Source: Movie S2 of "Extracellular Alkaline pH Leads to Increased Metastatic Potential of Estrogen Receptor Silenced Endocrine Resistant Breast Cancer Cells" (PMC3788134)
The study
The authors use lines made from human MCF-7 breast cancer cells by shRNA depletion of the estrogen receptor (ER). They change the pH of the culture medium by moving cells between 5% CO2 (pH 7.4) and normal atmosphere (medium rises to about pH 8.3), and examine morphology, signalling, motility and invasion.

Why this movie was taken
It follows IM-26 cells, one of the ER-silenced lines, after the pH is brought back down. Cells in a small petri dish had been at alkaline pH for about 30 min, then 5% CO2 was restored in the observation chamber of a live cell imager to return the medium to pH 7.4. A companion movie covers the exposure to alkaline pH. Single panel, greyscale transmitted light (phase-contrast appearance), no fluorescent marker; 20x magnification. No clock or scale bar is visible in the supplied frames, and the frame interval and exact duration are not stated for this movie.

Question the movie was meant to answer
What do the shape, size and position of the cells do after the medium goes from pH 8.3 to 7.4, and over what time?

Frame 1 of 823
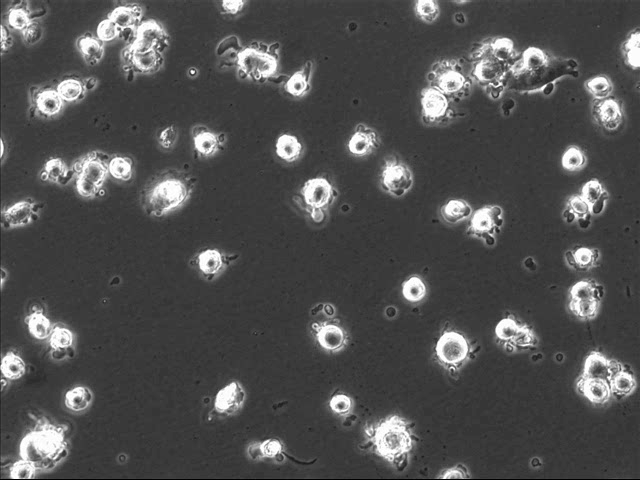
These are IM-26 cells, MCF-7-derived breast cancer cells whose estrogen receptor has been silenced. Such silencing is known to give a more mesenchymal phenotype (PMC3119661), and in the companion IM-26 division movie most cells lie flat with ruffled edges. In a sister line, brief alkaline exposure is known to make cells round up, shrink and form actin-rich, bleb-like structures (PMC5874017). Rounding depends on the balance between adhesion, actomyosin tension in the cortex and membrane-cortex attachment. Restoring CO2 should acidify the medium from about pH 8.3 to 7.4, testing whether the alkaline state is reversible and how fast.

At the outset, nearly all the cells are contracted and rounded, singly or in small clusters; their thick bodies refract strongly and shine in phase contrast. Many carry phase-dark lobes and knobs around the margin, probably blebs, though some of the thinner projections could be retraction fibres left by a formerly spread edge. One cell beside the upper-right cluster remains flat and elongated, so rounding is not universal. Small dark bodies lie free on the dish, possibly shed blebs or fragments. This is the same image that ends the companion movie of alkaline contraction, so by itself it shows the contracted state, not a response to CO2. It cannot show whether the blebs are active or which cells are viable.

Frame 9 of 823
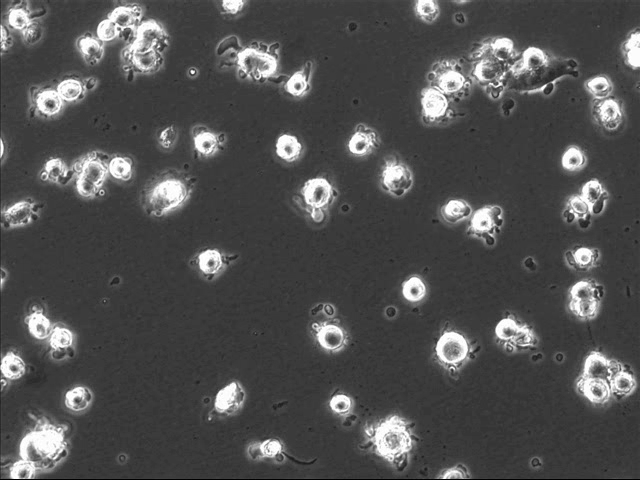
Nothing can yet be said about how the cells behave, because all nine frames hold a single image. Their fixed shapes, unchanged neighbours and the attached flat cell therefore say nothing about bleb activity, adhesion or a delay in acidification, and any faint flicker at the lobes is compression rather than cortical movement.

The next new image comes only at about frame 11. The companion movie, stated to last 39 min, contains 121 such images, so they lie about 20 s apart there. If this movie keeps that cadence, its opening nine frames stand for one instant. That spacing matters for the knobs: in other blebbing cells, a bleb expands for about 10-30 s and is pulled back over 1-2 min (PMC4632591), so a whole expansion could fall between two images. Whether these knobs are cycling blebs or retraction remnants remains open.

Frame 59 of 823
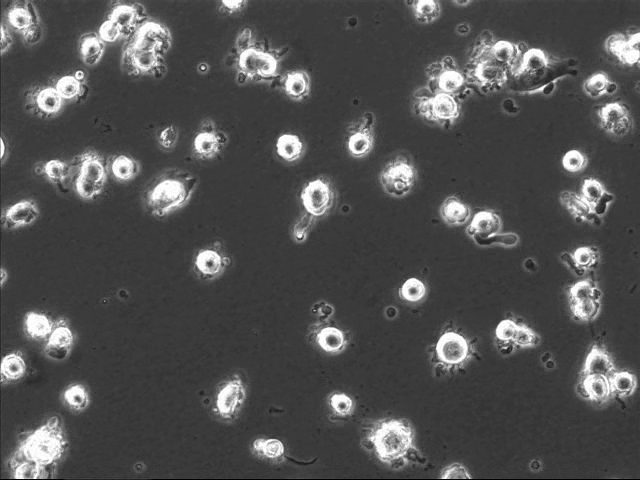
The rounded cells are actively reshaping their surface: many knobs swell, shift around the margin or disappear between images, and some lengthen into blunt fingers. The larger cell of the central-right pair carries a round lobe at frame 42 and a long process at 59, and the cell near the centre shows a similar one below it. A cell near the top has a long process by frame 26 that is largely gone by 59. The smooth, blunt outlines fit pressure-driven blebbing better than thin lamellipodia, so probably membrane detaches from the cortex, cytoplasm flows in, and a rebuilt actomyosin cortex pulls lobes back. Such activity suggests these cells are alive and contractile. The bodies stay in place and the one spread cell remains flat.

Each image in this interval is also an image of the companion contraction movie, one for one, but in the opposite order. Two real recordings would not repeat every bleb in reverse, so one of the two movies runs backwards. Extension and withdrawal may therefore be exchanged here, and the blebbing probably belongs to the alkaline contraction itself rather than to a falling pH.

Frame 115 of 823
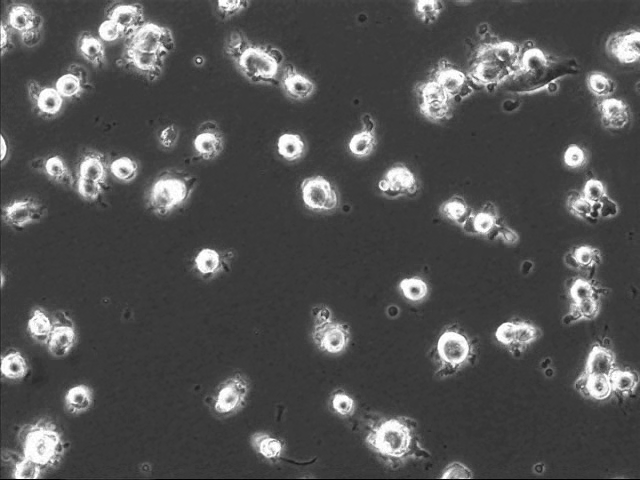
The rounded cells keep exchanging lobes, and several now show a full cycle of extension and withdrawal, which supports blebbing whichever way the images run. The cell near the centre loses its downward process by about frame 78, then stays compact with a changing, scalloped rim. The larger cell of the central-right pair loses its long process by frame 68, shows lobes at other sites, and has another extension on its original side by frame 115. Probably actin and myosin II rebuild a contractile cortex beneath each lobe and pull it in, while pressure escapes wherever the membrane-cortex attachment is next weakest.

Not every lobe cycles at this pace: the cell above the centre keeps its upward process, though its tip bends and reshapes, and a neighbour holds a small spherical bud from about frame 96.

The cell bodies remain rounded and almost in place, so this activity produces neither stable spreading nor travel. The images still match the companion contraction movie in reverse, so the absence of spreading is no evidence that recovery lags behind CO2.

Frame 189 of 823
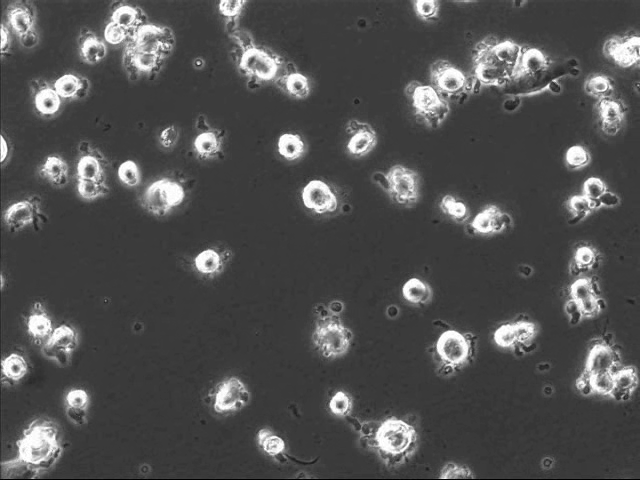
Most cells are still rounded and blebbing, but two lose much of their phase brightness for a time, as a cell would if it became thinner. The cell right of centre that held the spherical bud loses it, then broadens and pales through frames 152-177, with a wider margin. By frame 189 it has a more compact outline and a blunt lobe, so it is still active. Because this paling comes and goes, it reads alike in either direction of play: the cell probably lost height briefly, from a drop in cortical tension or a large bleb, and then recovered it.

The cell below centre pales by about frame 152 and stays grainy and scalloped, with round vesicle-like buds beside it. Flattening is possible, but swelling or loss of membrane integrity would also lower its refractivity.

Elsewhere, blebs keep cycling. The larger cell of the central-right pair has a long process at frame 127 that is gone by 140, followed by shorter lobes. The long-lived process above the centre has also shortened into small lobes, so it was slow rather than fixed. Stable spreading and net travel are still absent.

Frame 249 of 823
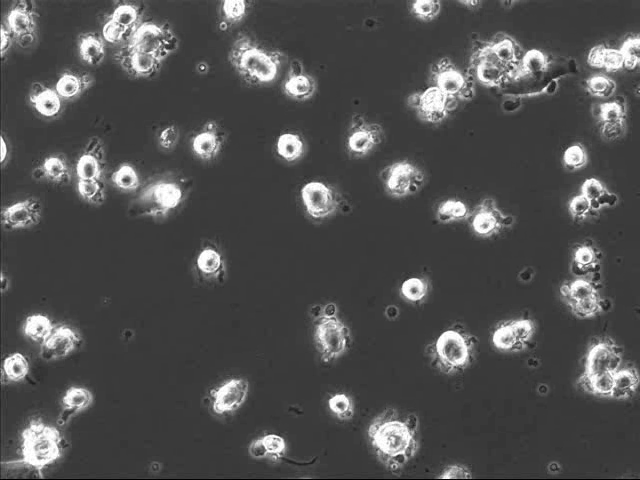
One cell changes from rounded to partly spread in the displayed order, but the event was probably the opposite: a spread cell drawing in its margin. Left of centre, a thin grey skirt appears beneath a bright body from about frame 209, and by frame 249 it tapers on opposite sides. It persists while blebs come and go, so it is an attached sheet rather than a lobe. In the companion contraction movie these same images run the other way: the sheet narrows, then vanishes under the rounding body, as expected when adhesions let go and cortical tension gathers the cell. Adhesions and actin are not visible here.

The two earlier pale cells do not stay flat. The one right of centre is compact, bright and lobed. The one below centre regains brightness and a clearer, elongated outline, making lasting membrane failure less likely.

Most other cells remain rounded and blebbing. Of two small neighbours right of centre, one carries a long process at frames 217-225 and the other at 225-235; both are largely gone by 249. Cells clearly differ in when they change state, perhaps through differences in residual adhesion or cortical tension.

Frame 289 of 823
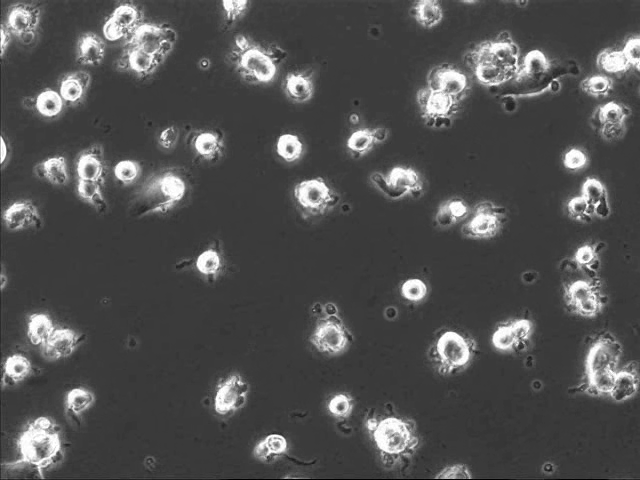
The cell left of centre has a more polarised sheet: its thin skirt persists throughout and by frame 289 fans mainly to one side, with a sharper lower edge, while the bright, thick body sits toward the opposite end. As displayed, this looks like asymmetric spreading. These images also run in reverse through the companion contraction movie, so the cell was more probably withdrawing an uneven margin, with adhesion lasting longer on one side while the cortex gathered the body at the other. The body shifts only slightly, so there is no clear migration in either direction.

Elsewhere, contractile activity still dominates. The larger of the two small neighbours right of centre shows a broad lobe through frames 256-269 that is largely gone by 276. Its partner instead keeps a paler lobe beside a shrinking bright body from about frame 256, probably because the two share cytoplasm; whether the lobe adheres is unclear. The cell above them has a long, bent, blunt process by frame 289. The cell below centre loses its elongated outline, so that shape was not stable spreading. Attachment remains strongly uneven among cells.

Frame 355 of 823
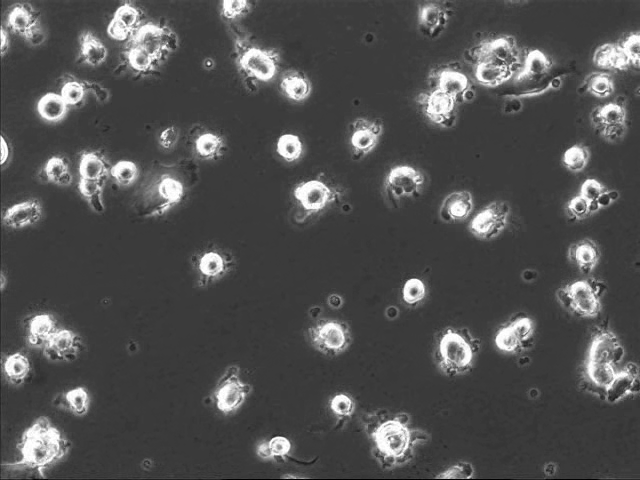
Pressure-driven blebbing still dominates, and one lobe suggests which way time runs. The pale lobe of the smaller neighbour right of centre grows slowly from about frame 243, becomes a sphere on a narrow neck by 322, bends into a curved process by 344 and is largely gone by 355. The lobe was therefore not adherent. At about 20 s per image, it took some three to four minutes to grow but well under a minute to go. Other blebbing cells do the reverse, expanding in 10-30 s and retracting over 1-2 min (PMC4632591). The companion's order, a quick outflow of cytoplasm and a slow actomyosin-driven return, is therefore the more natural one. The cell above it loses its long process by frame 300, and the larger neighbour raises and loses another broad lobe.

In the small group farther right, one process narrows into a chain of beads from about frame 322, perhaps through local constriction or membrane tension.

The partly spread cell left of centre keeps its skirt, which now also reaches past the body on the upper side. The central cell carries a bent, blunt lobe at frames 335-355, a bleb rather than a spreading lip. The thin attached sheet is thus confined to very few cells.

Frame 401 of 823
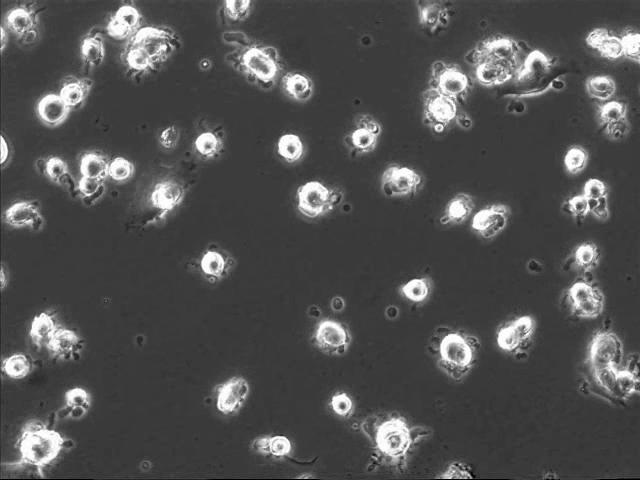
The one partly spread cell, left of centre, has a broader, grainier body from about frame 386, while its skirt persists. Its lower margin is broken into dark, finger-like or beaded pieces. In the displayed order this would be a body lowering into its sheet. Read in the companion's order, the same images show cytoplasm gathering into a thicker body and an edge pulling back from its last attachment sites, and the beaded margin resembles the retraction fibres that rounding cells leave behind (PMC10165398).

The central cell's looped lobe becomes a finger by 363-370 and is gone by 378, as a bleb would be. The larger small neighbour right of centre likewise has two lobes that disappear by about 386. In the group farther right, the beaded process folds back and shortens after 386, which suggests the beads stayed connected to the cell rather than being shed.

A cell near the top shows a long, blunt, hooked process from about 378. A smooth, quiet cell below and right of centre is briefly pointed in the single image at frame 401, perhaps from uneven cortical contraction. Contractility outweighs adhesion in most cells.

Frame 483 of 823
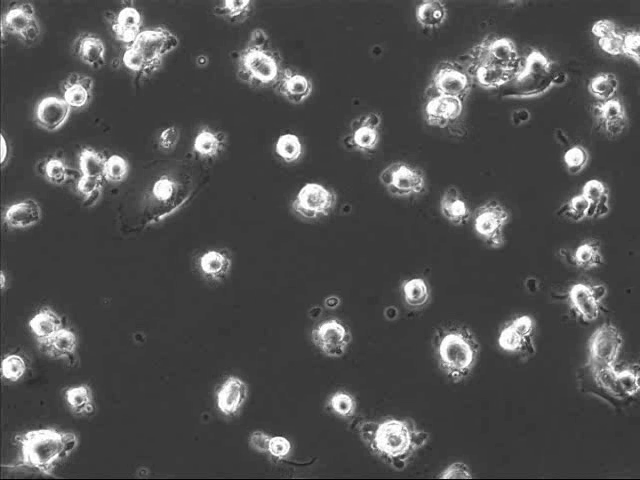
The cell left of centre has a broad attached sheet that by frame 483 tapers to opposite ends on both sides of a small, bright sphere. The sphere has its own sharp outline and lies next to a dark, granular region that is probably the sheet's own thick interior, so it is more likely a second, rounded cell resting on the sheet than a nuclear dome, though this is not certain. It barely moves. In the companion's order this is a flat cell beginning to lose its margin, not one consolidating its attachment.

Other cells change shape without settling. The cell above the two small neighbours broadens and pales by frame 442, with short lobes beneath it, but is bright and compact again by 483. The smaller neighbour swaps paired processes for a broad lobe, then another. The pointed cell is round by 428, so its asymmetry was transient. Even a smooth, round cell near the right side shows a long, thin process.

The group at the lower right edge shows a thin, curved margin that loses its fingers between 469 and 483; it is an attached edge, but whether it advanced or retreated depends on the order of play. Adhesion clearly holds only one cell flat.

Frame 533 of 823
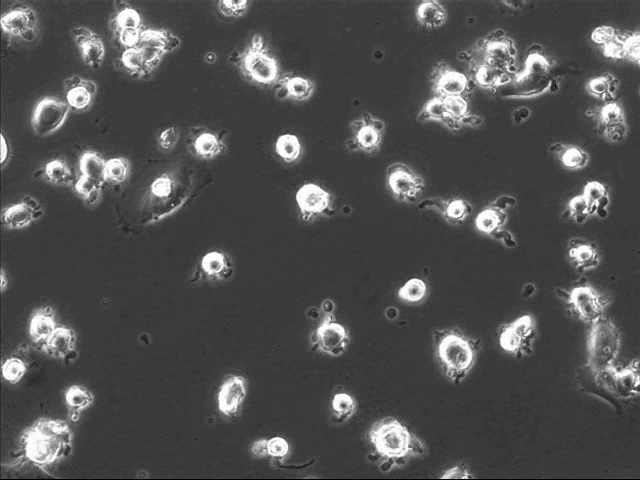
A second cell passes between rounded and flattened states. At the upper left, a smooth, round cell with little blebbing tapers from about frame 500 and by 533 is a broader, greyer teardrop with a thin bright rim, still touching its small neighbour. As displayed it flattens; in the companion's order it thickens from a teardrop into a sphere, probably as cortical tension rises and the far edge loses its hold. The quiet surface shows that rounding and blebbing need not go together. The cell left of centre holds its sheet almost unchanged. In the lower-right group, a pale cell is longer toward the cell above, and the thin margin persists, so attachment there is shared by neighbouring cells.

Elsewhere contractility dominates. The smaller neighbour right of centre has a long process by 508 and keeps it, while the larger one replaces a burst of fingers with two long processes. The round cell near the right side has lost its process by 508 and shows one again by 525.

The lower body of the upper-right pair resolves into two bright bodies by 516-533; overlapping cells separating, a large lobe or division could explain this.

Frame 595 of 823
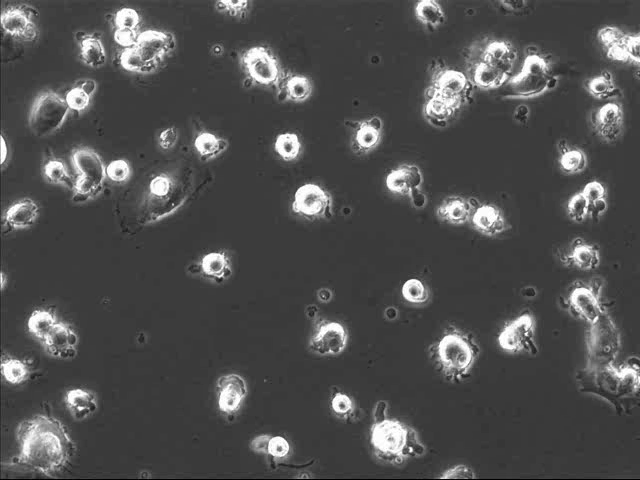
More cells lie at least partly flat in these images. The upper-left teardrop cell is broader through frames 564-595 and thin enough that its interior is nearly as grey as the dish, still touching its round neighbour. The mass in the lower-left corner is dimmer from about frame 585 with a broad, finely fringed skirt, and a cell in the group beside the established flat cell is a larger, paler oval. The lower-right group keeps its thin, scalloped margin. Since the companion shows these same steps backwards, the probable events are flat cells rising into domes: adhesion fails first around the edge, cytoplasm is drawn inward, and a fringe of fine strands is left where the edge was held.

Elsewhere cells stay contracted. The two small neighbours right of centre, after holding long processes for dozens of frames, have lost them by 595, while the cell above them carries a bulbous lobe. In the upper-right pair, the two lower bodies come together by 585, favouring overlapping cells or a large lobe; a division read in the companion's order would leave two bodies that stay apart.

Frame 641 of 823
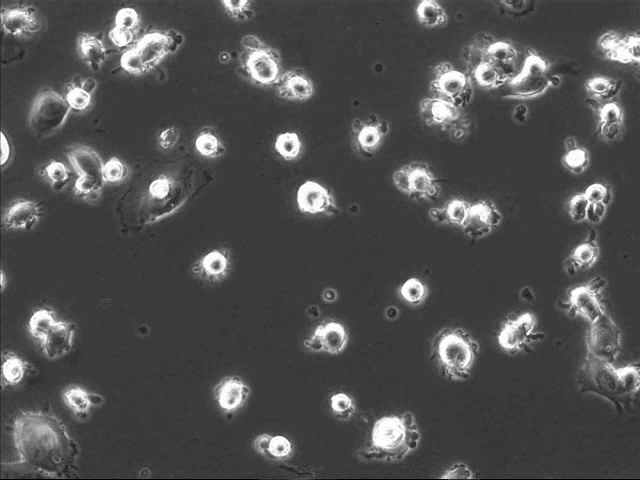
The lower-left corner cell shows how the flat and rounded states connect. It keeps its fringed skirt and loses most of its central brightness by frames 633-641, leaving a broad, grey sheet. As displayed, the skirt comes first and the thick body flattens later. In the companion's order the centre thickens while the fringe is still held, then the fringe goes, as expected if cortical contraction gathers cytoplasm before the last contacts fail. The upper-left cell and the sheet left of centre remain flat. The pale oval beside that sheet narrows, with bright lobes at its base.

Most cells stay contracted. A straight, thin, dark strand stands motionless beneath the larger small neighbour right of centre, with no sheet reaching it. It looks like a retraction fibre, which cells are known to leave behind as they round (PMC10165398), so this cell had probably already been spread. The cell above has a long process by frame 618 that is gone by about 633, then a paler lobe opposite. The round cell near the right side loses its process by 618 and shows one at 641. In the upper-right pair, the lower body is compact by 610, then carries a pale cluster of buds, more consistent with blebbing than division.

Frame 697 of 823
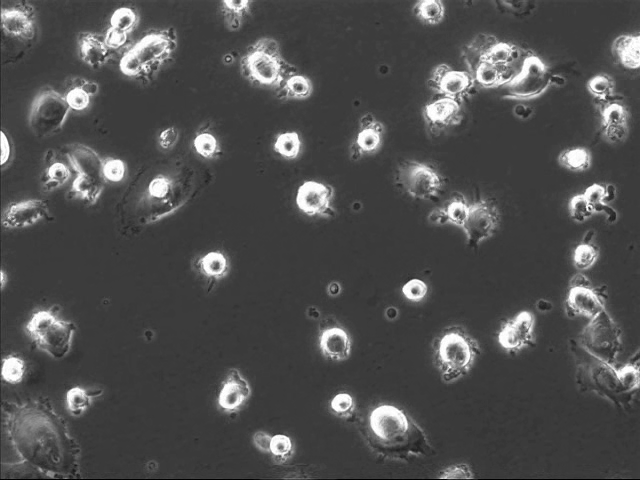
More cells cross between blebbing and flat states. The large, round cell near the bottom has knobs at first, a thin skirt by about frame 660, and a tapered sheet on one side by 697, while its body is still a bright dome. The larger small neighbour right of centre pales by 688-697 into a broad, grey body with pointed projections, and the cell above it pales and broadens from about 669.

Small dark beads stand apart from the upper cell at 669-679, before any visible sheet reaches them, and the strand beneath its neighbour is already where the sheet's tip lies at 697. A spreading cell would need such marks ahead of its edge; a cell rounding up leaves them behind as retraction fibres. The companion's order, in which these cells pull in their sheets, bead off the margin and start to bleb, therefore explains the images better. Rising cortical tension and failing adhesion would account for it, but neither is visible.

The lower-left sheet is thinner and wider, and the lower-right margin reaches farther. Elsewhere a round cell near the right side has a process at 669 that is gone by 688. The cells barely travel.

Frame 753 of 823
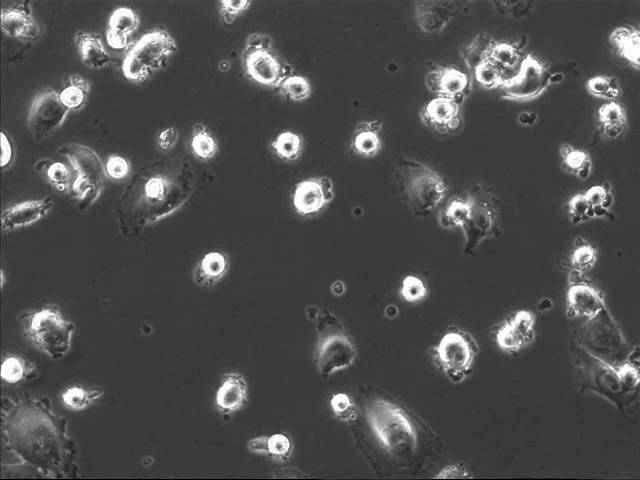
The change between dome and sheet is abrupt in these cells. The large cell near the bottom has sheet on both sides, and its bright dome dims and elongates by frame 725, leaving a long, tapered cell. The round cell just above it loses most of its brightness between about 725 and 743, with a frayed sheet on one side; that is some three images, or roughly a minute at the companion's cadence. The sheet left of centre took about 30 images, near ten minutes. A cell at the top edge also becomes pale and flat. Read in the companion's order, these cells round up within one to a few minutes once they start. A likely reason is positive feedback: in other cells, partial loss of adhesion triggers actomyosin remodelling, which drives further loss (PMC10165398).

The two cells right of centre stay flat once flat: the upper is a fan-shaped sheet from 725, and the larger neighbour is grey with a drawn-out tail. Their small partner remains rounded, with a shorter process.

Many cells still bleb: the lower body of the upper-right pair carries several lobes through 725-744 and is compact by 753.

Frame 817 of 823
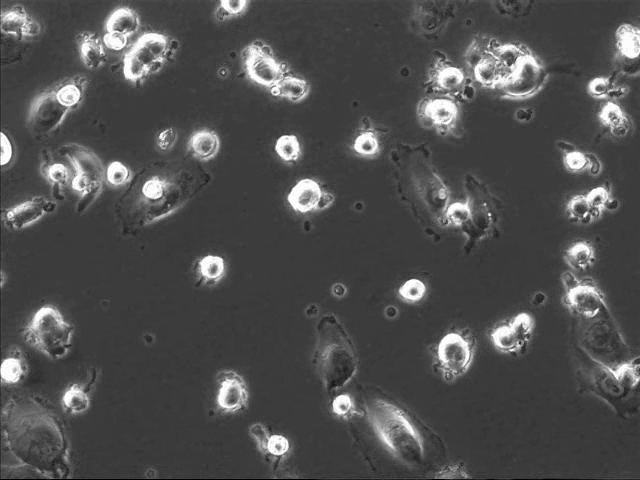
The flat cells are now at their broadest. The upper cell right of centre is a long, thin sheet by about frame 785, and its larger neighbour a flat spindle. The cell above the large bottom cell loses its last bright crescent by frame 806, exposing a probable nucleus. The lower-left sheet is thinner, with most of its knobbed fringe gone. The small, rounded cell to the upper right of the sheet left of centre is broad and pale only at frame 817. In the companion's order these are cells still well attached early in alkaline exposure, and this small cell has just rounded up.

Other cells are contracted even so: the lower body of the upper-right pair carries blunt fingers through 785-796 that are gone by 806, and the round cell near the right side has opposing processes.

The population is therefore mixed, with little travel. These images do not show that rounding is reversible, because the same images in the opposite order make up the contraction movie. What they show well is that contraction is asynchronous: cells in one dish, under one pH change, lose their hold at very different times.

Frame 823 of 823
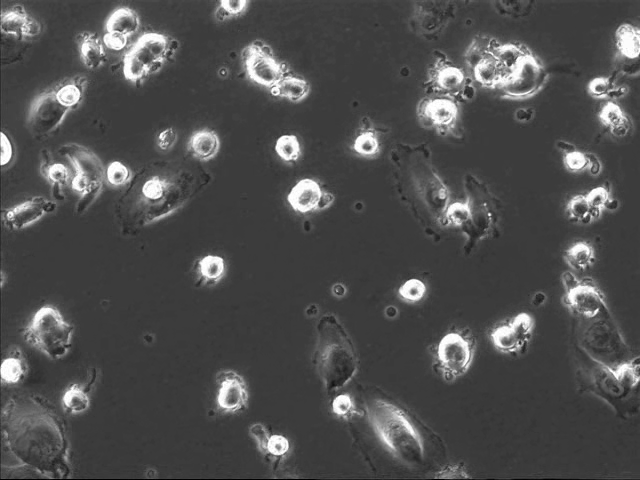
The cells do not change over these last six frames because a single image is held from about frame 817 to the end. The fixed lobes, such as the two opposing processes of the round cell near the right side, therefore say nothing about whether contractility or spreading has stopped, and the small pale cell to the upper right of the sheet left of centre cannot be tested further.

This closing image is also one from inside the companion contraction movie, about 10 min after its start at that movie's stated length. There it shows a population partway into alkaline rounding: a minority of cells still flat, and most already contracted and blebbing. It therefore cannot serve as the endpoint of recovery at pH 7.4, and whether these cells would have recovered remains unknown.

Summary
Each IM-26 cell appears to be set by a contest between cortical actomyosin tension, which rounds it and drives blebbing, and integrin adhesion, which holds it flat. These molecules are inferred; only shape is visible.

The movie contains 89 different images, each held for 8-10 frames. All 89 are also images of the companion alkaline-contraction movie, in exactly reversed order, so one of the two runs backwards. It is probably this one. Lobes here are gained in patches about 15% smaller than those lost (averaged over 19 cells; 12 of 19 agree), a modest asymmetry opposite to known blebs, which expand fast and retract slowly (PMC4632591). Dark strands and beads also stand where a sheet edge will only later appear, as retraction fibres would in reverse (PMC10165398).

As displayed, nearly all cells start rounded and blebbing. One left of centre gains a sheet from about frame 209 to 483, others follow at the upper left (500-595), lower left (585-641), and right of centre and near the bottom (660-753), and roughly a dozen of about fifty end flat. The likely real sequence is the opposite: flat cells round up one after another, then bleb almost in place. Brief alkaline exposure is known to do this to a sister ER-silenced line (PMC5874017).

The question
This file cannot answer it. The displayed shapes suggest partial, late and staggered re-spreading with little travel: the bright, rounded area covers about 10.5% of the field until roughly frame 450 and 8.3% near the end. Because the images are those of the contraction movie, they are not independent evidence of recovery after pH 8.3 is returned to 7.4, and no recovery time can be taken from them. The companion's 39 min for 121 images gives about 20 s per image, so these images span about 29 min of that recording. Read forward, they suggest that single cells round up in about one to ten minutes, at different times, with bodies staying near their original sites. A genuine recovery recording may exist, but it is not this one. Medium pH is not shown, so pH as the cause of contraction also rests on the experimental design.

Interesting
1. The cell beside the upper-right cluster runs against the others. As displayed, its flat sheet narrows by about frame 411 and a bright, rounded body occupies its place at the end; read forward, it flattens while its neighbours round up. It may be pulled or released by contracting neighbours. The shape change is fairly certain; the cause is not. Live actin and membrane labels, with isolated cells for comparison, could separate these.

2. Rounding looks switch-like in some cells, with the dome forming in about a minute, yet took about ten minutes in the cell left of centre. Positive feedback between adhesion loss and cortical tension could explain the switch, with moderate confidence. Imaging myosin and paxillin reporters alongside intracellular pH, with graded ROCK or integrin inhibition, would test this.

3. The sheet left of centre carries a small, bright sphere that keeps its size and sharp outline while the sheet is broad, even at the start of the companion movie. It is probably a second, rounded cell lying on the sheet rather than the nuclear region. Nuclear and membrane dyes with confocal sections would decide.

